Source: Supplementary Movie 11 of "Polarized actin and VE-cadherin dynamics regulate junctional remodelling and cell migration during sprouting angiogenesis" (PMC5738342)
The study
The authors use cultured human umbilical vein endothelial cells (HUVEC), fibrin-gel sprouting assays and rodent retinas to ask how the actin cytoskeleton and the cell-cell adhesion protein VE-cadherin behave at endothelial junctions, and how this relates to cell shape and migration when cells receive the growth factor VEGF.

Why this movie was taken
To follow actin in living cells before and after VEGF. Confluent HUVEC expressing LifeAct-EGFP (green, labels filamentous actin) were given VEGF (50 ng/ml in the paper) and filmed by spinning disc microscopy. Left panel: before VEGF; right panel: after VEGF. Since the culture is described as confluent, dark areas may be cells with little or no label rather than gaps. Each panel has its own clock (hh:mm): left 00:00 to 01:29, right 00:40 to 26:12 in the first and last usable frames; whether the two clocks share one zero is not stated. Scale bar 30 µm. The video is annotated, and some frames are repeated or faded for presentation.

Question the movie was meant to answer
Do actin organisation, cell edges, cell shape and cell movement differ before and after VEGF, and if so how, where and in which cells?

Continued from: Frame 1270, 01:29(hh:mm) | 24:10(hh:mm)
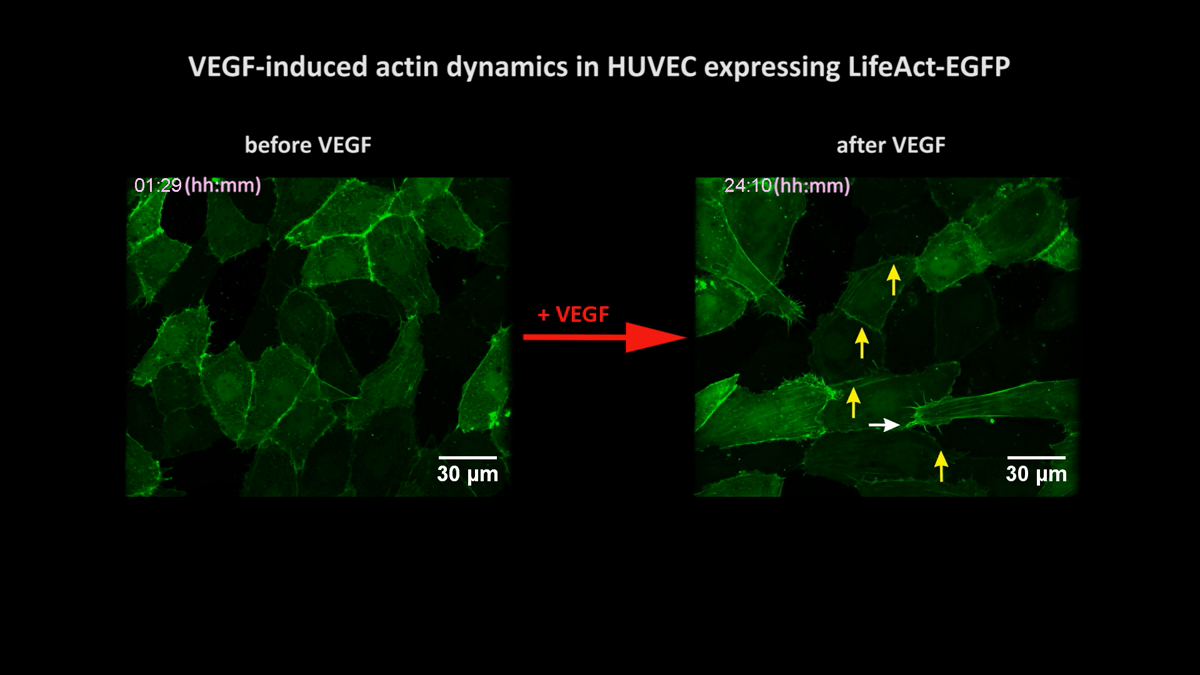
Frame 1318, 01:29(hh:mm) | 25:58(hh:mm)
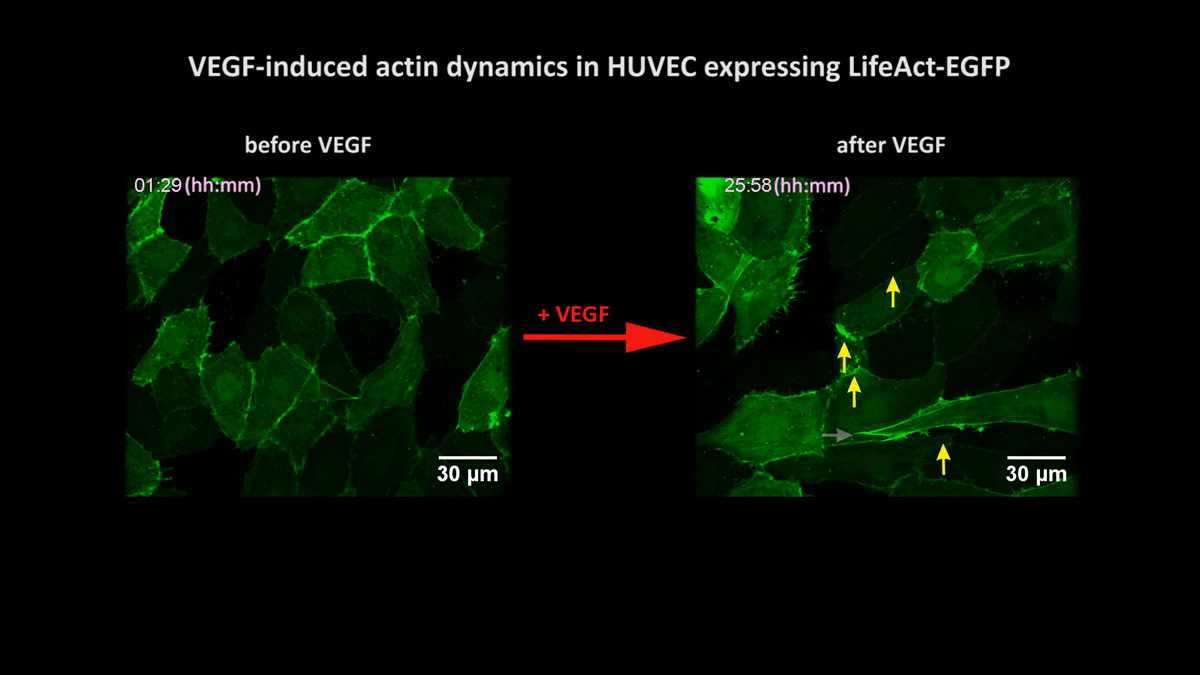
With VEGF, the arrowed endothelial cell extends until its front nears the first arrowed cell, which now sits broad within the left group, then stalls. It advances about 35 µm by 25:25, while its spiky fan narrows into a thin point backed by bright cables. The front then makes no further progress, so protrusion has probably given way to axial actomyosin tension. Contact inhibition is uncertain because a narrow region of dim cell still separates the two bright cells.

One of the dim, so far stable cells is lost. The rounded cell between two yellow arrows keeps its outline through 25:45, shrinks by 25:52, and by 25:58 has collapsed into small fragments and a bright actin clump against its neighbour's end. Death or abrupt detachment is likely.

The upper-left cell's elongation proves transient: its process curls by about 24:37 and is pulled in by 25:04, leaving a broad, spiky edge. The first arrowed cell keeps a defined border as its bundles weaken, so edge and stress-fibre-like actin again change separately.

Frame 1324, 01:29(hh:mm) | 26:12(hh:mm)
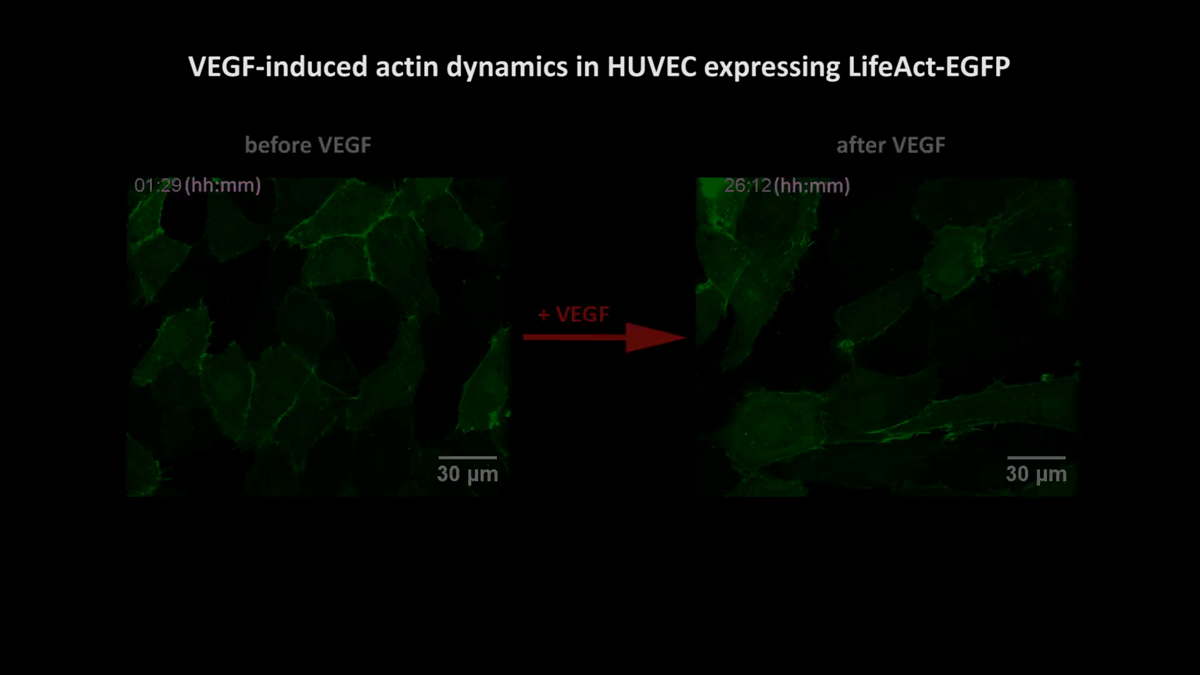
With VEGF, these endothelial cells are still reshaping individually after more than 25 hours. Over 14 minutes the upper-left cell pushes its lower tip about 10 µm into the dark area and tapers, while its side spikes become less prominent. Local protrusion with tension along the body probably drives this, so the cell is elongating again after pulling in its earlier process. The first arrowed cell does the opposite, drawing in its pointed rear by about 15 µm and becoming blunter.

The remains of the collapsed cell gather into a compact actin-rich body, with a thin strand to the cell below, while the dim neighbour keeps its outline. This favours cell death with retained debris. The newest arrowed cell's cable-backed tip remains stalled. The overall signal drop is a presentation fade, so actin loss cannot be inferred.

Across the movie, junctional actin, edge protrusion and elongation occur in both conditions; after VEGF, some cells elongate and migrate extensively, others little. The short untreated record leaves the size of VEGF's contribution uncertain.

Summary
VE-cadherin is known to join endothelial cells and couple junctions to actin, so protrusion and actomyosin tension can reshape a monolayer without dispersing it. LifeAct shows actin only; the roles of VE-cadherin, Rac–Arp2/3 and myosin here are inferred.

Before VEGF (00:00–01:29), mostly polygonal cells kept actin along shared borders but still remodelled: contacts narrowed, a new one formed after 01:02, two cells elongated, one of them behind a spiky front that advanced 25–30 µm in 40 minutes, and small edge protrusions appeared at 01:04–01:06. The VEGF panel shows the same field on a new clock. After VEGF, parallel bundles rearranged and broad, spiky fronts formed by 01:13. One cell left the upper group by 04:29, joined the left group and became a band over 100 µm long by 09:40. Other bundled cells then migrated: one entering at about 09:46, one at 15:51, and one from the field's edge that turned inward after 21:55 and stalled after 25:25. The first of these lost its narrow shape and settled as a broad member of the left group, losing a partner by 22:43 and rejoining it by 23:30. Elongation often reversed, and some cells travelled little. Three cells collapsed, at about 08:52, 14:30 and 25:58.

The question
Partly. Before VEGF, junctional actin lines predominate, with small, brief protrusions (01:04–01:06), but bundles, spikes, a broad front and shape change already occur. After VEGF, axial bundles, strong elongation and sustained migration are conspicuous in some cells (01:13–04:29, 09:40–14:23, 15:51–20:34, 22:43–25:25), with fronts advancing about 35 µm per hour. Speed alone does not separate the conditions: over equal half-hour spans the untreated field changed at least as much. Persistence and extent do look different, but the baseline lasts only 1.5 hours. The response is uneven: the compact cell moved with little elongation, and dim cells largely kept shared borders and position. Junctional actin is redistributed rather than generally lost.

This movie has no long untreated control, but the same study's phase-contrast Supplementary Movie 5 does. There, cells given buffer for about 28 hours stay mostly polygonal, with some elongated ones, while VEGF-treated cells become long and aligned; the alignment index rises from 0.11 to 0.54 with VEGF and from 0.17 to about 0.25 without. That supports VEGF as a cause of elongation in this culture system, though not of each event here. VE-cadherin dynamics are not shown.

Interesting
First, contact redirected migrating cells more often than it stopped them. The second migrating cell slid around the compact cell (17:05–20:01) before moving on to the first arrowed cell. Junctions may guide migration by shifting protrusion to free edges. In other endothelial work, large junctional lamellipodia at the migrating pole drive movement while small ones at the sides let neighbours slide past (PMC7815704). The study's Movies 12 and 13 show an Arp2/3 subunit gathered at the front of a VEGF-elongated cell and Rac activity highest at one pole. I am confident of the path, not the mechanism. VE-cadherin and Rac imaging in these contacts, with local Rac photoinhibition, would test it.

Second, the most mobile cells were often bright and densely bundled, while dim cells travelled little. This could reflect different VEGF responsiveness, a LifeAct expression effect, or easier detection of bright cells. Confidence is low. Tracking all nuclei with a low-level actin reporter and measuring VEGFR2 activity would separate these.

Third, cells collapsed within minutes at about 08:52, 14:30 and 25:58, leaving compact bodies, while some neighbours kept their outlines. Death or extrusion may open space and release tension. Loss is clear, death is likely, and any link to VEGF or phototoxicity is unknown. Caspase and membrane-integrity reporters, unexposed controls and single-cell ablation would test this.

